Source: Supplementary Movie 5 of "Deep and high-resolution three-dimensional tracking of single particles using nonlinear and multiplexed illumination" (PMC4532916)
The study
The authors build a two-photon microscope that locks four offset laser foci onto one fluorescent particle and follows it in 3D. They test it on beads in solution and gels, and on labelled epidermal growth factor receptor (EGFR) in A431 human skin cancer cells grown as monolayers or spheroids.

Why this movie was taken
It is the spheroid example, in a live, serum-starved A431 spheroid about 100 µm wide, at 50 µm depth. By the methods, surface EGFR carries a 40 nm fluorescent bead attached through a biotinylated anti-EGFR antibody; the caption calls the target a single EGF molecule. This is a computer rendering, not raw fluorescence: red surface = stained outer plasma membrane, blue surfaces = stained nuclei, from a ±5 µm slice (51 × 51 µm) imaged before tracking, so they do not report cell movement during tracking. The rainbow line is the particle's path, coloured by time (blue = beginning). The view changes from overview to close-up. Tracking lasted 350 s; playback 15×. No clock or scale bar is visible in the frames supplied.

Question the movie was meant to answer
How does a single labelled receptor complex move over time deep in a spheroid, and where is its path relative to the stained membrane and nuclei?

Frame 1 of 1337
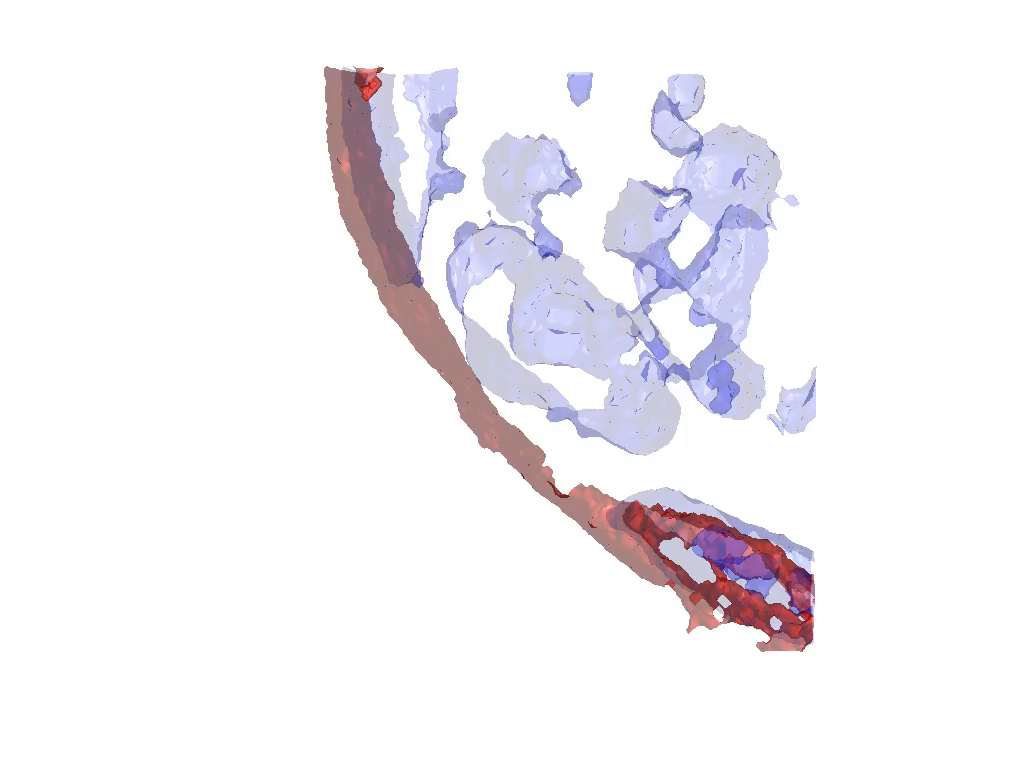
An A431 spheroid is a ball of epidermoid carcinoma cells packed against one another, with an outer layer of cells facing the medium. These cells carry unusually many EGF receptors. In other work, ligand binding makes EGFR dimerise and signal, and clathrin-coated pits then often carry it inward to endosomes that motors move along microtubules. Serum starvation lowers growth-factor input, which should keep more receptors at the surface. The experiment will follow one bead-tagged receptor complex, to see whether it wanders in the membrane, is confined, or travels as if in cell-driven transport. The methods describe an antibody link and the caption an EGF molecule, so ligand activation cannot be assumed.

The spheroid is shown here as a fixed map from before tracking, with no path drawn yet. Stained outer membrane forms a curved boundary, and nuclei crowd the interior. Some nuclear surfaces lie thin and parallel to that boundary, suggesting flattened peripheral cells. At one end the membrane splits into two sheets around nuclear signal, probably wrapping a single outer cell. Membranes between deeper cells are missing, probably because the dye reached them poorly, so empty gaps there are likely cytoplasm and unstained borders. Joined nuclei may simply reflect surface thresholding.

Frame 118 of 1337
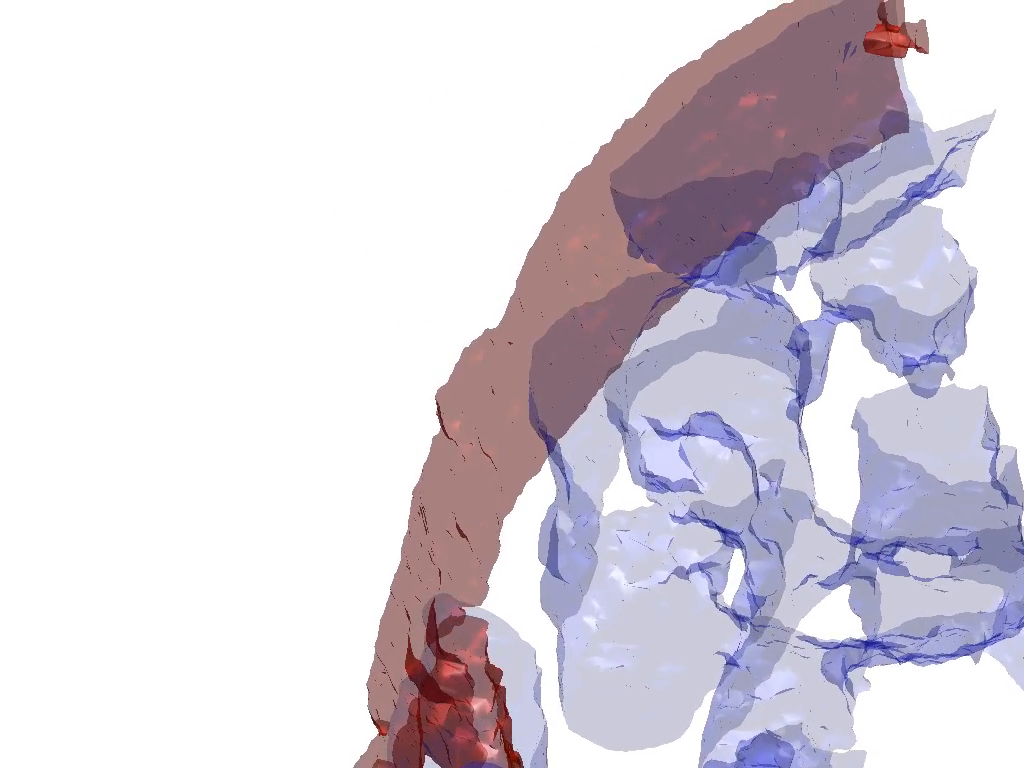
The spheroid shows no biological change here: the same pre-tracking map is turned and enlarged, and no receptor path is drawn yet. Seen obliquely, the outer membrane is a nearly continuous curved sheet through the slice, consistent with peripheral cells forming a coherent face toward the medium. One flattened nucleus runs close along its inner side, so that cell probably has only a thin layer of cytoplasm there. A second nucleus comes to overlap the membrane only because of the viewing angle; it has not moved outward.

This geometry matters for the receptor. A path that follows the sheet would fit diffusion in the plasma membrane, whereas one extending inward, between membrane and nuclei, would make internalisation more plausible.

One earlier reading weakens: where the membrane splits, nuclear signal also lies beyond its inner sheet, so a single wrapped cell is uncertain. Dye entry into a damaged cell, or overlap between the stains, could also explain it.

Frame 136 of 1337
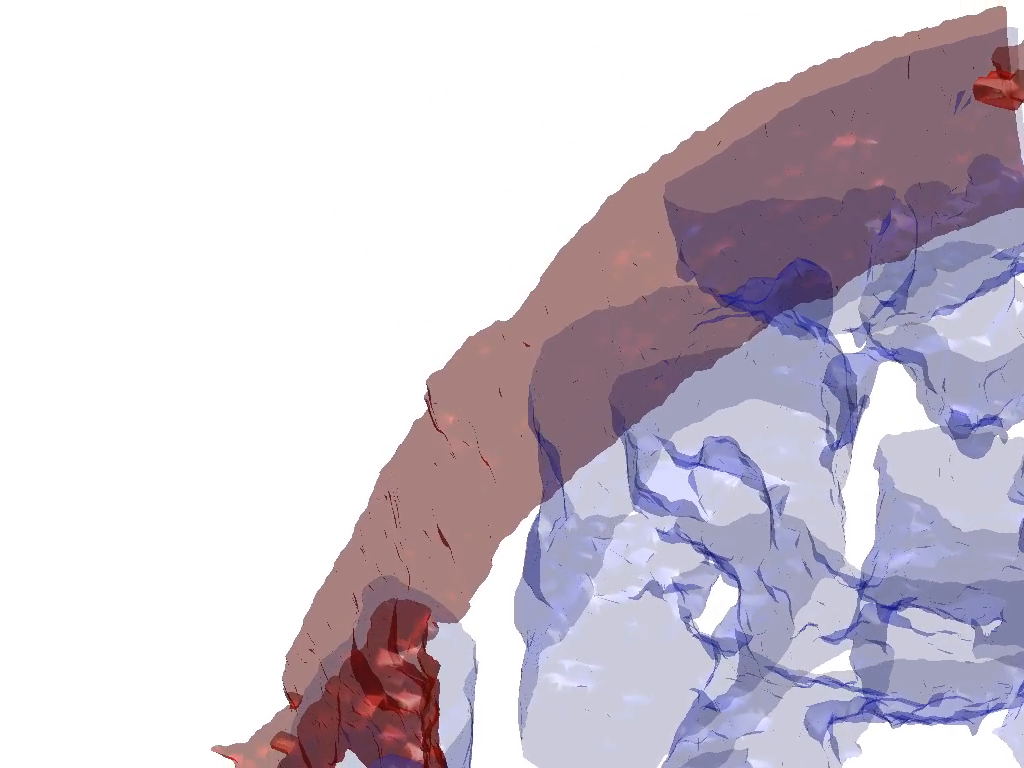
The spheroid shows no biological change: the same fixed, pre-tracking map keeps turning, and no receptor path is drawn, so nothing can yet be said about EGFR motion. More nuclei now overlap the outer membrane and the gaps between them narrow, but all shift together with the viewpoint, so no nuclei are migrating or cells compacting. The membrane's broad band is mostly the depth of the imaged slice seen obliquely. A plasma membrane is only nanometres thick, so a path lying over this band could still be well inside a cell; only its depth relative to the sheet can tell.

Where the membrane splits, stained membrane now also extends outward past the base of the inner fold. This makes another explanation plausible: the dye may have entered a cleft between two neighbouring outer cells. If so, membrane receptors could lie along that inward fold without having been internalised.

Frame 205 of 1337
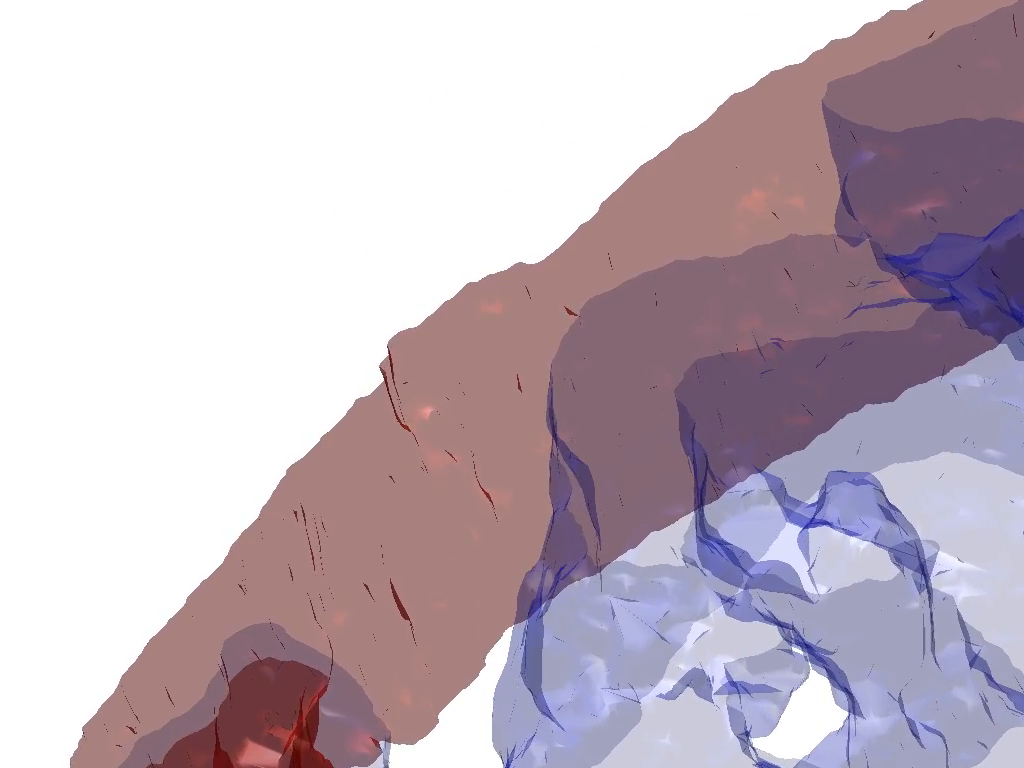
The spheroid again shows no biological change: the view closes in on one stretch of outer membrane while the map itself stays fixed, and no EGFR path is drawn yet. Along this stretch, between the fold and the nearest group of nuclei, the membrane has no nuclear signal behind it. Peripheral cytoplasm probably fills that space, giving an internalised receptor room to travel without meeting a nucleus. A small step in the membrane's outer contour may mark where two outer cells meet, though one uneven cell surface would look similar.

At the fold, a rounded nuclear outline stays around the membrane signal as the view turns. That slightly favours the damaged-cell explanation over a cleft between neighbours, but does not settle it.

In other work, EGFR diffusing freely in the membrane can cover several micrometres in a few minutes, so a long path alone would not prove motor transport; sustained direction would be stronger evidence.

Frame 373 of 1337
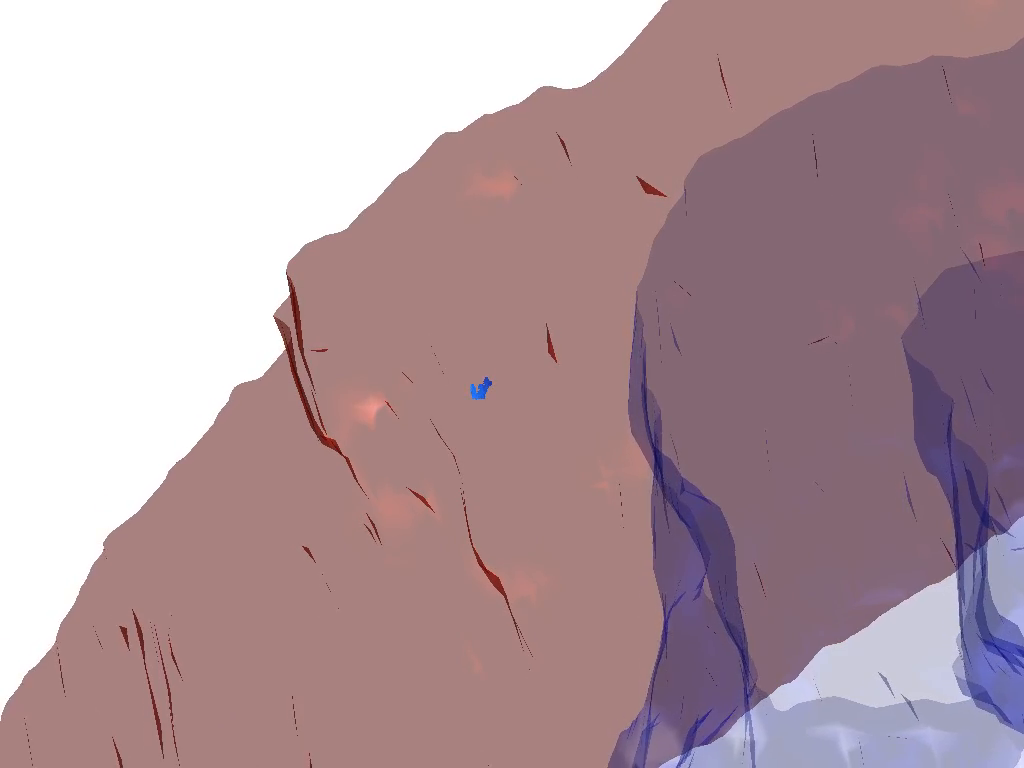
The labelled EGFR complex has begun to move, and so far it stays local. Its path starts over the nucleus-free stretch of peripheral membrane, makes a short shift, then bends back, forming a compact hook much smaller than the neighbouring nucleus. Only the earliest part of the track is drawn, so this is a first glimpse of its behaviour.

A short, turning path gives no sign yet of sustained motor transport. It would fit a receptor slowed or held in a small membrane domain. In other work, the actin-based membrane skeleton and clathrin-coated pits restrict EGFR in this way, and a bead carrying several antibodies could crosslink receptors and add drag. A tethered endosome just under the membrane, or slight drift of the whole cell, could look similar.

The complex lies over the membrane band, but this viewpoint cannot separate surface from cytoplasm. The membrane and nuclei only enlarge with the view.

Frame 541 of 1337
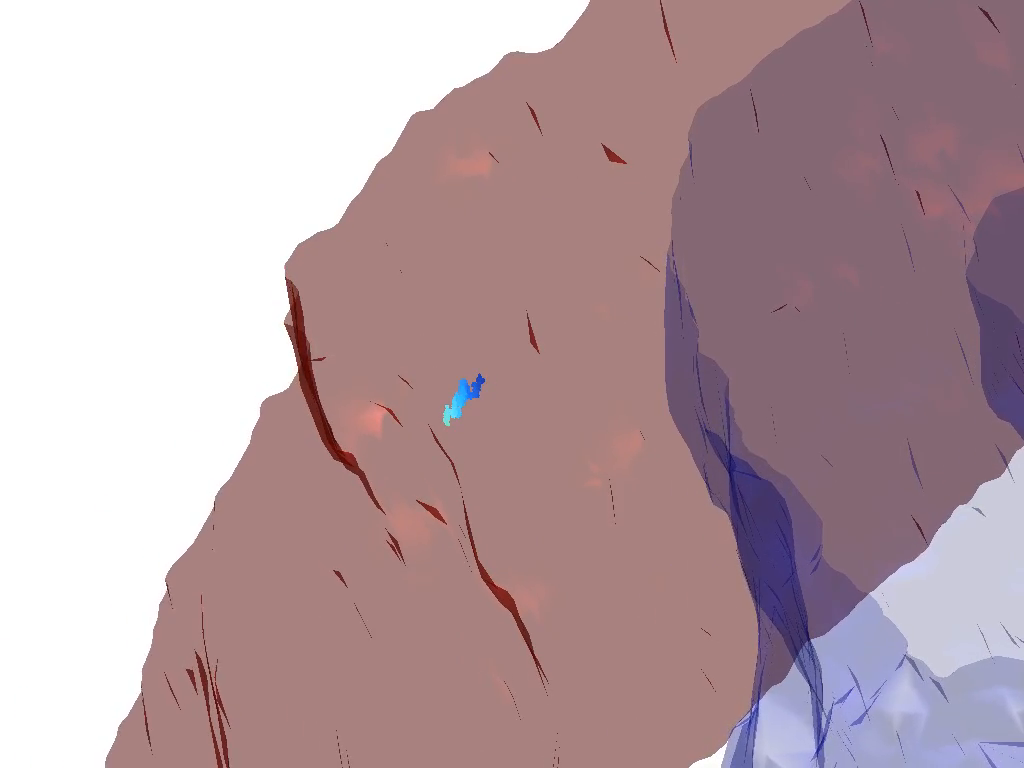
The EGFR complex has left the small area where it began. It lingers around the hook at first, then the path lengthens by slow, back-and-forth extensions away from the nearest nucleus, roughly along the outer membrane's contour. This weakens my earlier idea of confinement in one small domain. The thickened, overlapping stretches suggest the receptor repeatedly jiggles locally and then shifts on, as expected if it escapes from one membrane-skeleton compartment to the next. The strokes largely share one direction, however, so tracking error along the microscope's depth axis may supply part of the jiggle.

The net shift from the start is only about 1 µm after some two minutes of tracking. In other work, motors carry early endosomes over long passages at 1–2 µm per second (PMC3167862), so no fast, sustained run is evident. Hindered membrane diffusion with chance bias fits, but so would slow actin flow, a vesicle moving slowly in the cortex, or drift of the cell. Running along the contour does not prove that the receptor is still at the surface, because depth remains unresolved.

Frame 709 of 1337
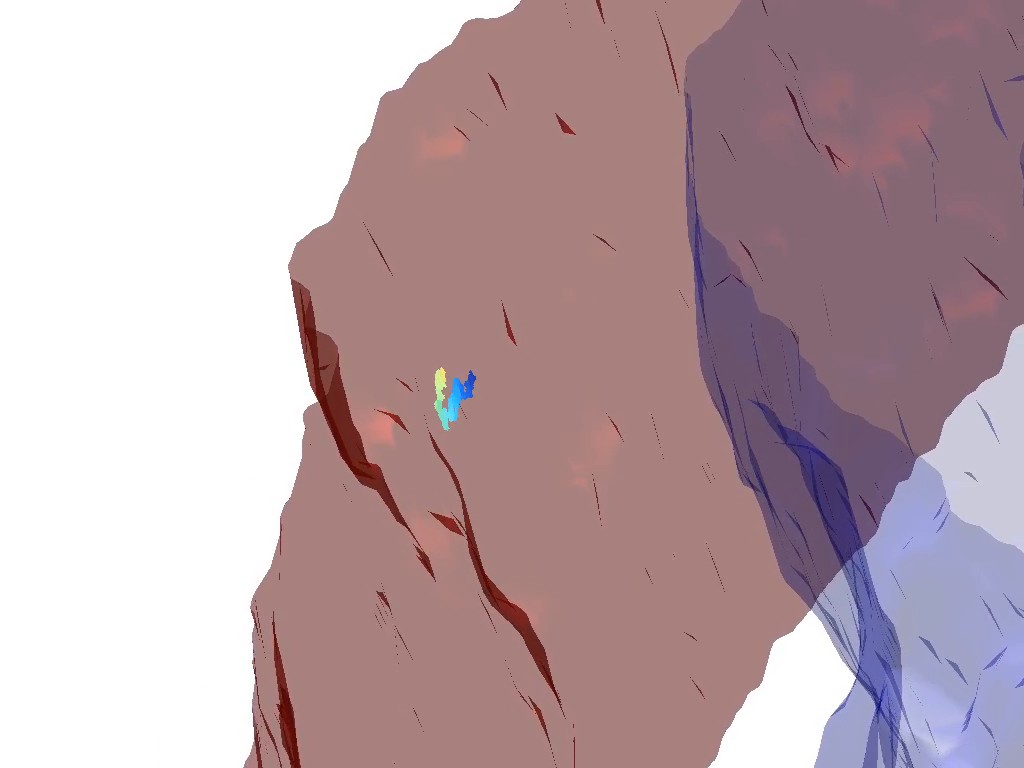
The EGFR complex has reversed. After turning at the far end of its first excursion, it moves back beside its earlier path in small, jittery advances until, in this view, it is nearly level with its starting point, then lingers there, where the newest part of the track thickens. The return took about a minute and a half. It is only partial: the new limb lies to one side, roughly half a micrometre from the start even in projection, and any separation in depth is hidden.

The reversal weakens my earlier suggestions of steady actin flow or one-way cell drift, since either should keep carrying the complex the same way. Slow, hindered diffusion fits better: the receptor probably jiggles within local membrane-skeleton compartments and occasionally escapes, with no preferred direction. The return limb does not retrace a single track. A vesicle in the cortex switching between filaments or motors, or a back-and-forth cell movement, remains possible.

The path still overlies the peripheral membrane and does not approach the nucleus, giving no clear sign of inward transport, though depth is unresolved. The stained map changes only with viewpoint.

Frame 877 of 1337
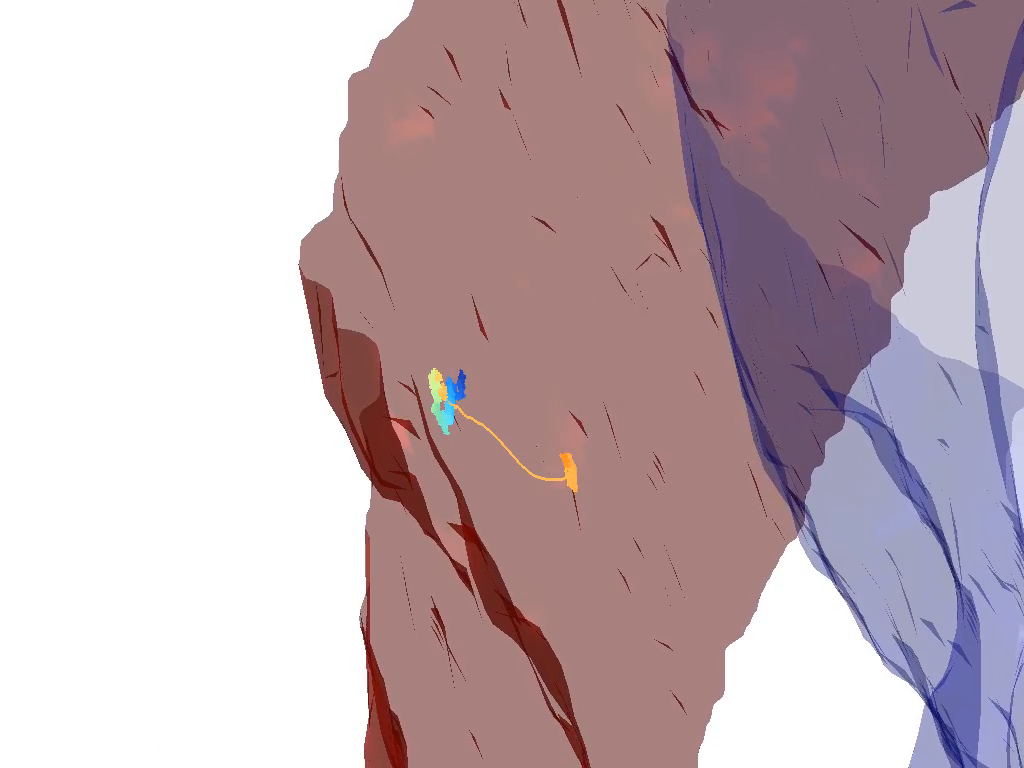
The EGFR complex has switched from local wandering to a rapid, directed run. For about half a minute more it jiggles within its original cluster, then it leaves along one smooth line that bends near its inner end, and stops nearer the nucleus but well short of it. The run covers perhaps 2–4 µm, two to three times the earlier excursion, and nearly all of it appears within about 2 s of real time, so the complex moved at roughly 1–2 µm per second.

Diffusion would rarely produce so straight and quick a move, so my preference for hindered diffusion now fits only the earlier phase. The complex was probably in an endosome that a motor pulled along a microtubule; in other work, early endosomes make their longest passages at 1–2 µm per second, mostly driven by dynein (PMC3167862). Internalisation itself is not visible and depth remains unresolved. The tracker re-locking onto a second bead could also draw such a line, and at this speed that alternative has to be taken seriously.

For most of a minute at its new site the complex jitters within a short, elongated patch, as if the carrier had detached, stalled or become tethered.

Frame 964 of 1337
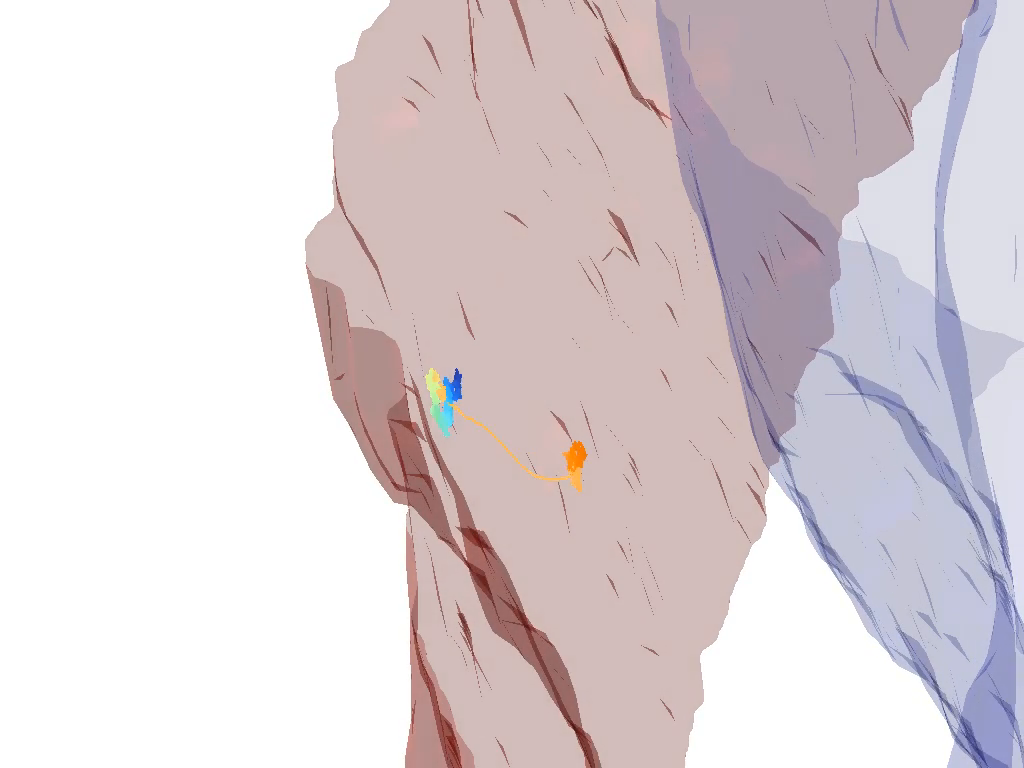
The EGFR complex has stayed where its rapid run ended, jiggling locally without starting a second run. The new track does not lengthen toward the nucleus. It builds up at one end of the earlier elongated patch, widens there and reaches slightly beyond it, while the other end receives almost no new positions. The complex has therefore crept a few tenths of a micrometre from where it arrived instead of circling one fixed point, and the patch as a whole stays elongated.

This stop-after-run pattern, now about a minute and a half long, fits an endosome whose motors have detached or stalled, leaving it caged by actin or loosely tethered to another organelle. In other work, EGFR endosomes often alternate directed phases with non-directed ones (PMC3447934). A receptor confined in the membrane, or a second, slow-moving bead after re-locking, would look much the same, so this pause does not confirm internalisation. The drawn track has stopped growing before this frame, about when the 350 s of tracking should be used up. The membrane and nuclei then become more transparent, a rendering change.

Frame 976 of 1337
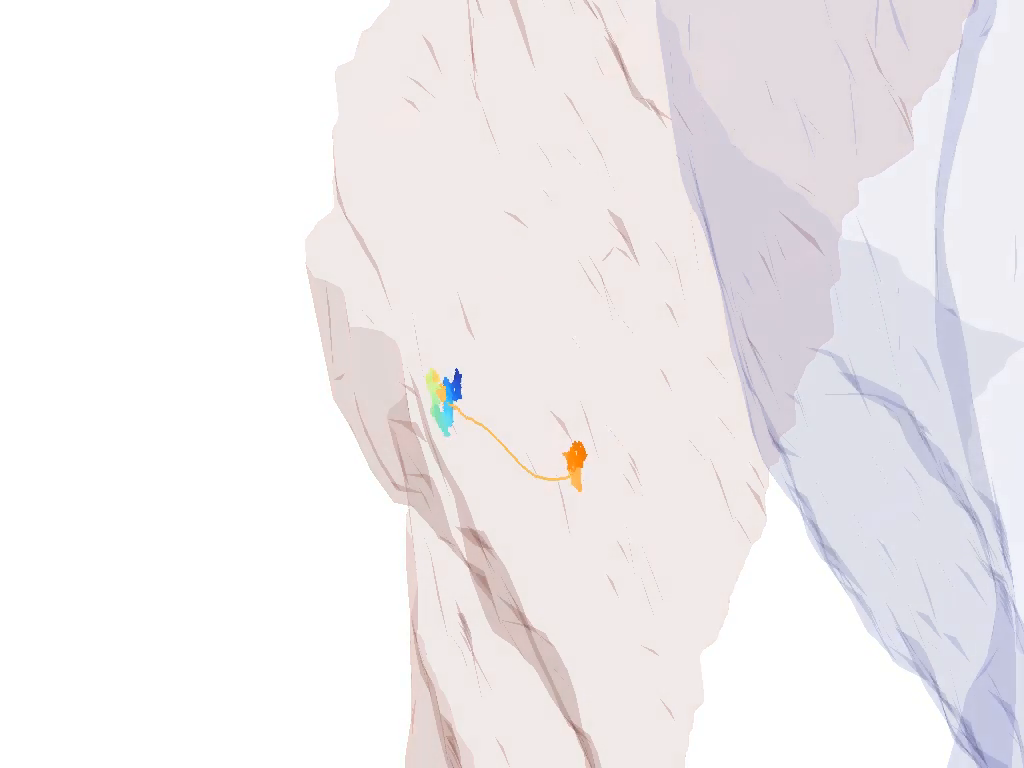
The EGFR complex gives no new information in this interval: its track is already complete, no position is added, and the cluster keeps exactly the same outline. The pause at the inner site therefore stands as recorded, about a minute and a half, and is not lengthened here. What the complex did afterwards is unknown; recording simply stopped while it was still jiggling locally, so a second run could have followed.

Continued jiggling up to the end of the record within one small area fits a carrier that is stalled, tethered or caged by surrounding cytoskeleton, but it equally fits a receptor confined in the membrane, so it adds no evidence for internalisation. The stained membrane and nuclei fade together while their outlines stay fixed; this is a rendering change, not membrane loss or nuclear breakdown, and it does not reveal the complex's depth.

